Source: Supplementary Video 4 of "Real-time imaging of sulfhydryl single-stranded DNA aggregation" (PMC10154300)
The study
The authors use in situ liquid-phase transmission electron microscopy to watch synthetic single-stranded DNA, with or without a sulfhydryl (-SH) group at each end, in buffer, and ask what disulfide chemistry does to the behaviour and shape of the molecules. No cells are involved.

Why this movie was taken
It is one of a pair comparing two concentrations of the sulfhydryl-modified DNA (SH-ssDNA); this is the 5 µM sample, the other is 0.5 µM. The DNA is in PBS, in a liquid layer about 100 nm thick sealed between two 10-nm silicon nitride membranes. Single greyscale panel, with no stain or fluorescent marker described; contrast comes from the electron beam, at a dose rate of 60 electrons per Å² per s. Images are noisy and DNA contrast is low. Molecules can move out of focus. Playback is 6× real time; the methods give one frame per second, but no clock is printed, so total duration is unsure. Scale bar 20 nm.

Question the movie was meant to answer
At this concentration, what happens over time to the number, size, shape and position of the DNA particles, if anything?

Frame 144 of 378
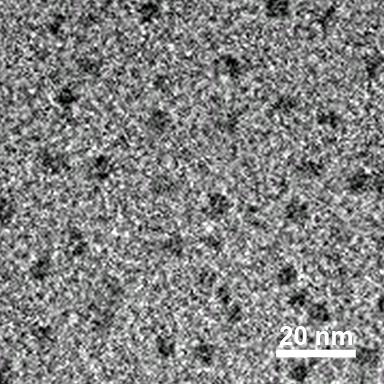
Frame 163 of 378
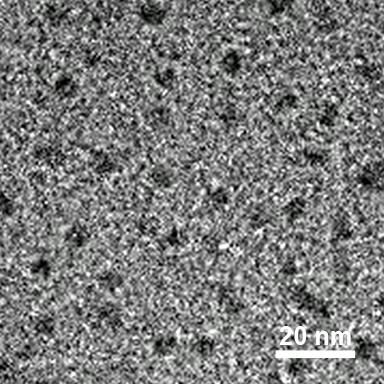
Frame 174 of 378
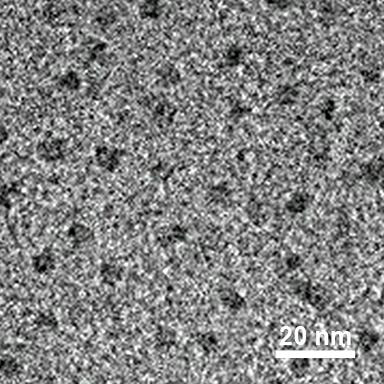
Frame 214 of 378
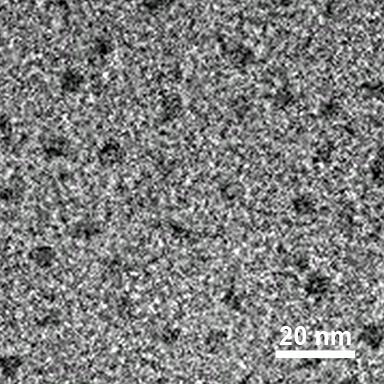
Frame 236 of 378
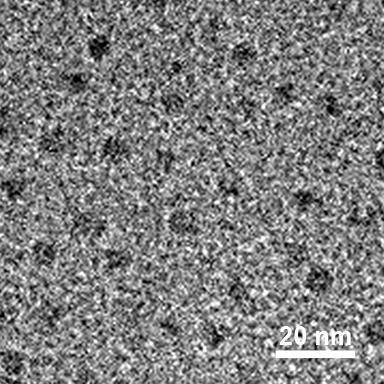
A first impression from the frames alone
Two DNA bodies join end to end, stay elongated for about 50 frames, then collapse into one compact body that never re-separates. Seen: two distinct particles close from roughly 7 nm centre to centre (frame 105) to about 5-6 nm (frames 144-151). The gap fills at about frame 150. The body is 10 nm or more long at first, about 8 nm by 214, then stays about 6.5 nm to the end. Inference: linking and compaction look like separate steps, as expected if two coils connect at one or a few points and later interpenetrate. Established: a terminal disulfide could make such a link. Entanglement, surface adhesion or beam-induced crosslinking would look the same.

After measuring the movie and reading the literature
Two DNA clumps touch, shorten, and become one
In one followed pair, two neighbouring clumps of thiol-tipped DNA touch, form a stretched body and round up into one, but the shortening begins at about the time they bridge, 29% of the image contrast is lost, and the paper already plots the same kind of event.

The tests that would identify the bond (thiol-blocked DNA, reducing agent, lower dose) are not in this paper's movies, so the disulfide reading is untested. The two tests that could be run on the proposed mechanism, a held elongated stage and conserved contrast, both came out against it.

What is seen, in one pair: two dark bodies at the lower right of the 5 uM movie are separate to about frame 149, form one elongated body at 159-199, and are one compact body from about 209 to the end. Aspect ratio falls from 3.2 to 1.16 by frame 213 and stays below 1.3; neighbours have a median of 1.24. One control pair, 10-12 nm apart, did not close.

The two steps are not supported. From frame 153 spacing falls steadily, 0.059 nm per frame. A pause at about 6.7 nm does exist, at frames 124-144, but before any resolvable bridge. The bridge test itself is weak: positive only at 153-159 and unstable outside that window.

Packing of all material into one body is not shown. The pair keeps 0.71 of its contrast. Of 13 unjoined neighbours, 2 lost at least as much over the same interval and 5 by frame 357. In the two-body fit the loss falls mainly on one partner. The final body still exceeds either starting body, so coalescence with some loss remains the best reading, at about 70%; partial loss of one partner is a serious rival.

The paper already contains this. Figure 4 draws and plots two bodies meeting, elongating and rounding, and Supplementary Figure 2 gives eight more pairs. This same pair is visible touching at T+30 s and compact at T+60 s in Figure 3a. Those panels resemble frames 151 and 302, so by inference there are about 5 frames per real second and the event takes about 13 s, in line with the authors' plots. Figures 1, 2 and 5 add no two-body join. Similar joins occur in 2 of the 5 other movies opened, one measured and one by eye.

Figure 2c's gel shows that SH-ssDNA forms larger species in bulk, which favours spontaneous linking in general, not in this pair. Reviewers pressed beam and surface effects and the title was softened. Snowman-to-sphere relaxation is known for metal particles in liquid-cell TEM. The finding is a correct sighting of a reported event, with its mechanistic reading unsupported.

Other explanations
1. B fades or is partly lost while A shifts and grows. For: B's fitted contrast falls by more than half while A is flat; pair loss ranks third lowest of 14. Against: the final body exceeds A alone; the split is poorly defined once bodies overlap. About 22%.

2. Overlap in projection of bodies on opposite membranes. For: about 100 nm liquid (Methods). Against: one body for about 170 frames with no re-separation, and contrast does not add. About 8%.

3. What bonds them, given joining: terminal disulfide, beam-radical crosslink, entanglement, surface pinning. Not separable here. Gel of bulk SH-ssDNA shows larger species without a beam (Fig 2c), which supports spontaneous linking in general but not in this pair. Reviewers raised beam and surface effects at 60 e/A2/s.

4. Drift, duplicated frames or scale-bar overlay: excluded as cause. B lies near the bar mask before about frame 125, so early contrast is slightly low.

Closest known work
PMC10154300 (opened; source paper) is nearest: same sample and same event type with length and width plotted for one pair in Fig 4c and eight in Supplementary Fig 2. Left over here: integrated contrast with 13 neighbours, and a pause before bridging in 1 pair. Neither amounts to a new result.

PMC9307684 (passages opened): liquid-cell TEM of Pt and Pd particles; snowman shapes relax to spheres, within 10 s for Pt. Same geometry, different material.

PMC11681318 (passages opened): beam damage and crosslinking of polymers; supports the beam rival.

PMC11962711 (abstract only): review of beam effects.

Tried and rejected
My first statement that 5 of 13 neighbours lost as much by frame 225 came from single windows; averaged, it is 2 of 13 and has been replaced. Fixed-width two-Gaussian fit after frame 213: second component wandered. Elliptical fit before 165: length at limit. Bridge-excess test: unstable before 130 and after 165. Video 5 second join: fit failed. Two other possible elongated bodies in Video 4 were viewed, not measured. Searches for DNA coalescence in liquid-phase TEM found only the source paper.

